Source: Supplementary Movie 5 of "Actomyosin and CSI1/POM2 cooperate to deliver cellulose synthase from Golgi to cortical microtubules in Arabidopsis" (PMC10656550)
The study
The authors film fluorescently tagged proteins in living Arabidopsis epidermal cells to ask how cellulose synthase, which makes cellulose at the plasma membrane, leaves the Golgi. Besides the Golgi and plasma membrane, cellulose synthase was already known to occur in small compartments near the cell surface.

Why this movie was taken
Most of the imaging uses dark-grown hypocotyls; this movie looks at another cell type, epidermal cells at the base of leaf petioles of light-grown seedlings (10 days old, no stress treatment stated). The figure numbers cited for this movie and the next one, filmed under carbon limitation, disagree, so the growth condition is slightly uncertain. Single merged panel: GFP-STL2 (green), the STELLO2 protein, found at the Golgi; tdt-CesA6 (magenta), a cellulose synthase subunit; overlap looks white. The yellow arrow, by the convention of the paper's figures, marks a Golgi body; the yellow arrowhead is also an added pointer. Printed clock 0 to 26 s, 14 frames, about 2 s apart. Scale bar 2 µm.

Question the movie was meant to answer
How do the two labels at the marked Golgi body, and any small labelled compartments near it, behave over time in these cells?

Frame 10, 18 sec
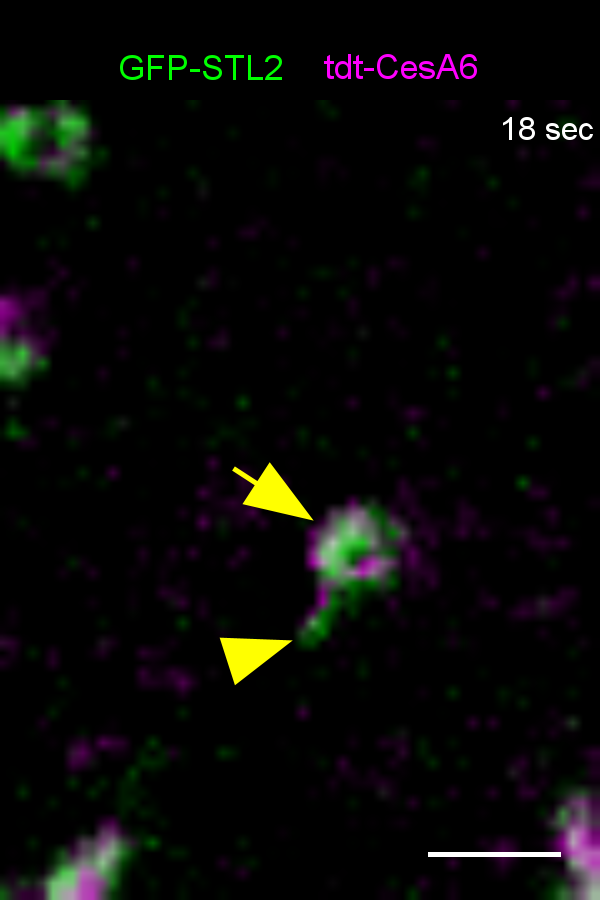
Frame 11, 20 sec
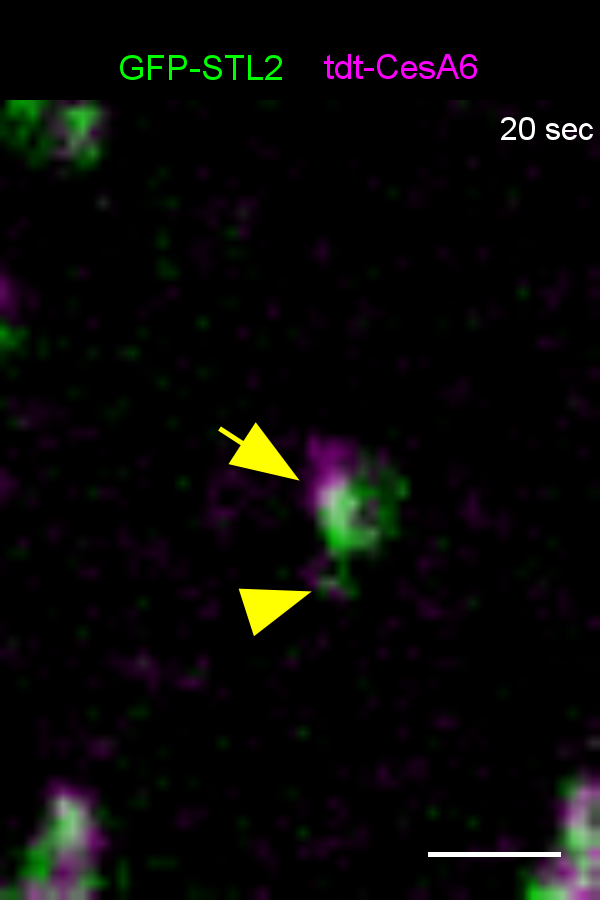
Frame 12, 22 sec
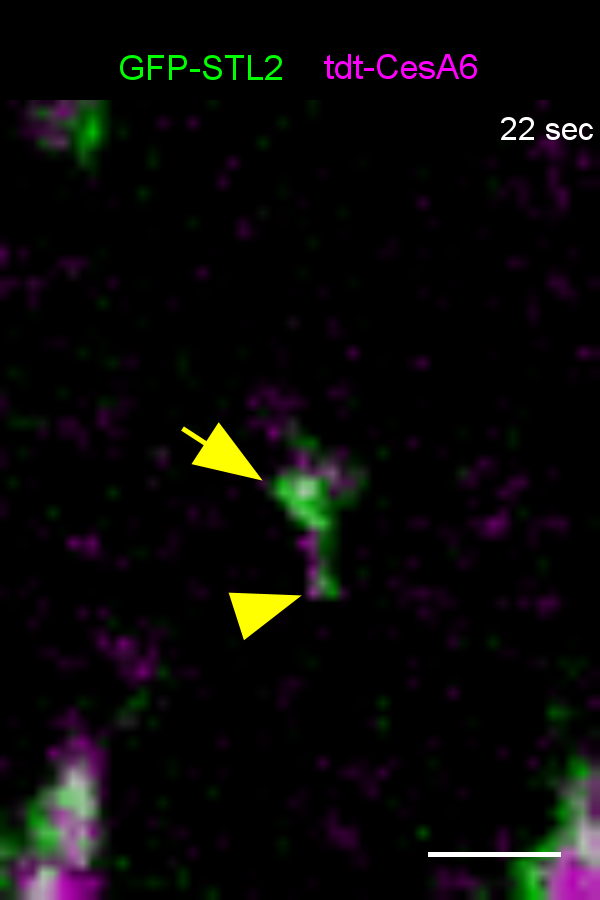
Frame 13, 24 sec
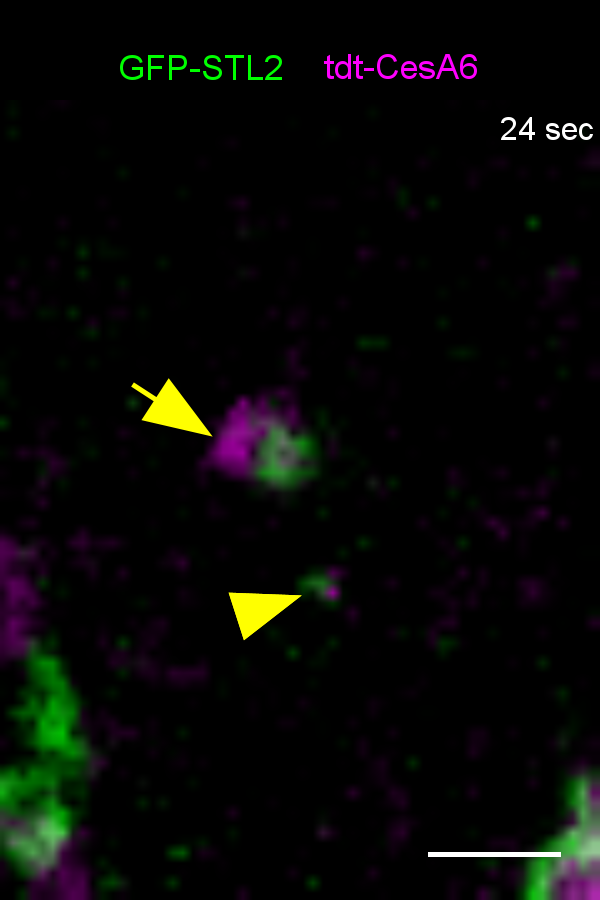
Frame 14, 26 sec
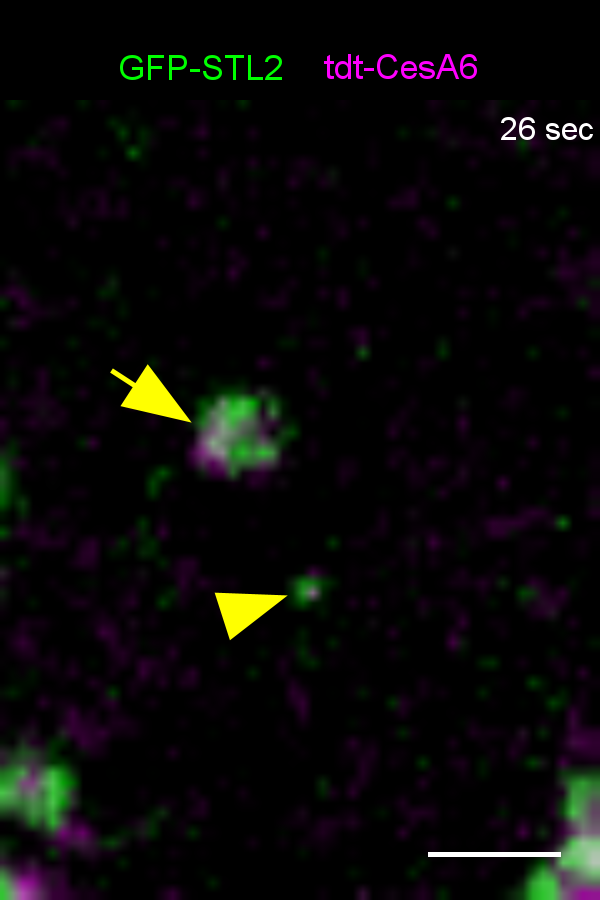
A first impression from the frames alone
The tip stays nearly fixed before and after separation while the stack leaves. Seen: from 20 to 26 s the tip stays within a few tenths of a micrometre while the stack travels about 2 µm. Its position barely changes when the neck disappears, so it neither recoils strongly nor drifts away. Inference: the tip is held at a cortical site and the moving stack supplies the pulling force. In other work small CesA compartments associate with cortical microtubules, but no cytoskeleton is labelled here.

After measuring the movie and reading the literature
Golgi tail tip stays put while Golgi leaves
In one filmed plant cell, the tip of a Golgi membrane tail made one last jump and then stayed nearly still while the Golgi body left and the neck vanished, something the authors already report and explain by anchoring of the tip to microtubules.

What could not be tested comes first: this petiole movie has no microtubule, actin, CSI1 or ER label, and no petiole drug or mutant data were found in the paper, so anchor and pulling force are unseen here.

A Golgi body draws out a thin membrane tail that breaks off as a small compartment carrying both labels. In this one event, over three intervals from 20 to 26 s, the tip takes steps of 0.13, 0.05 and 0.24 µm while the stack takes 0.54, 1.00 and 0.46 µm, a net 0.35 against 1.96 µm. A second routine agrees to about 0.1 µm. The smallest tip step falls where the neck disappears, so there is no strong recoil. Frames are not repeated.

Several measurements narrow the claim. From 18 to 20 s the tip moved 0.6-0.8 µm, about as far as the stack, so it slid or was dragged before it stopped. Only one interval follows separation, and in it the compartment moved 0.24-0.33 µm in the stack's general direction. Channel offsets blur motion below about 0.2 µm, and field drift could be checked only with a Golgi cut by the frame edge.

Two of three opened hypocotyl rupture movies agree. In Movie 7, with microtubules and actin labelled, the tip moves 0.03-0.15 µm per 5 s after one 0.24 µm step. In Movie 2 it moves 0.03-0.23 µm, but only at one of three tracking thresholds. Movie 6 is not a clean repeat: its tail end keeps shifting. In two of two retraction movies, one wild-type-like and one csi1-3, the tail returns and no dot is left.

The source paper already makes this its central result. Tips engage microtubules while the Golgi travels on actin, and may slide before stopping; with CSI1/POM2 at the tip 0 of 47 events retract, without it 13 of 13 do, and in csi1-3 35 of 35 do. Tail-end displacement is plotted in Figs 2d, 3d, 4g and Supplementary Fig. 5f; successful ruptures range from zero to about 2 µm, so fixity is a tendency. Supplementary Fig. 4c-d shows the petiole case, apparently this event mirrored (inference).

A free vesicle in slow cytoplasm (diffusion bound about 0.012 µm2/s) or an ER contact cannot be excluded in petiole cells. The nearest opened paper is the source itself, and nothing is left as new beyond a frame-by-frame measurement. Real, ordinary, already reported: low score.

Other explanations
1) Small vesicle in slow, viscous cytoplasm with no specific anchor after fission. For: the three steps fit free 2D diffusion with D about 0.003 µm2/s, 95% upper bound about 0.012, and only one interval is post-fission. Against: the tip did not recoil before fission while the tail was stretched, and csi1-3 tails retract. About 12%. 2) Tip held at an ER or ER-plasma membrane site. For: no ER label in any movie opened, and ER tethers of Golgi are known (PMC5853478, abstract only). Against: CSI1 dependence in hypocotyl. About 5%. 3) A different spot coming into focus at 24 s. Against: position matches the tip to 0.05 µm and no comparable spot lay there earlier. About 2%. 4) Illusion from the overlay arrowhead or display. Against: pointers were masked and the signal itself stays. Below 1%. Lack of recoil alone does not prove a load-bearing anchor.

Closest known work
PMC10656550 (source, opened): nearest known work; same phenomenon, apparently the same event, mechanism tested in hypocotyl. Left as new: only a per-frame measurement of one petiole event, no new biology. PMC3952479 (review, opened): SmaCCs/MASCs pause for long periods on cortical microtubules; no tail stretching in the passages read. PMC4906169 (opened): STELLO at the Golgi; no tails in the passages read. PMC2685615 (Golgi pausing on microtubules): not in the open collection, not read. PMC5853478 (Golgi-ER tethering): abstract only.

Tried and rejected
Fixity over the whole event: rejected, the tip jumped 0.6-0.8 µm at 18-20 s. Movie 6 as a clean repeat: withdrawn after measurement; the lowest end is threshold-dependent and moves 0.13-1.05 µm per 5 s from 35 to 50 s and 0.09-0.39 µm from 50 to 65 s. Authors' arrowheads as a track: rejected, static for many frames. Channel offset as a mobility gauge: rejected, noisy and acquisition order unknown. Movie 2 tracker: at thresholds 30 and 45 it gave steps of 0.47-0.68 µm into and out of frame 7; I judge this a tracking failure because the tip sits near the same place by eye, and only threshold 60 ran through (0.03-0.23 µm), a choice made after seeing the results. csi1-3 tracker: tip steps 0.30-0.42 µm per 2 s before retraction, then it caught other objects. Drift by patch registration: uninformative. Before 18 s in the main movie the tracker follows the stack edge.

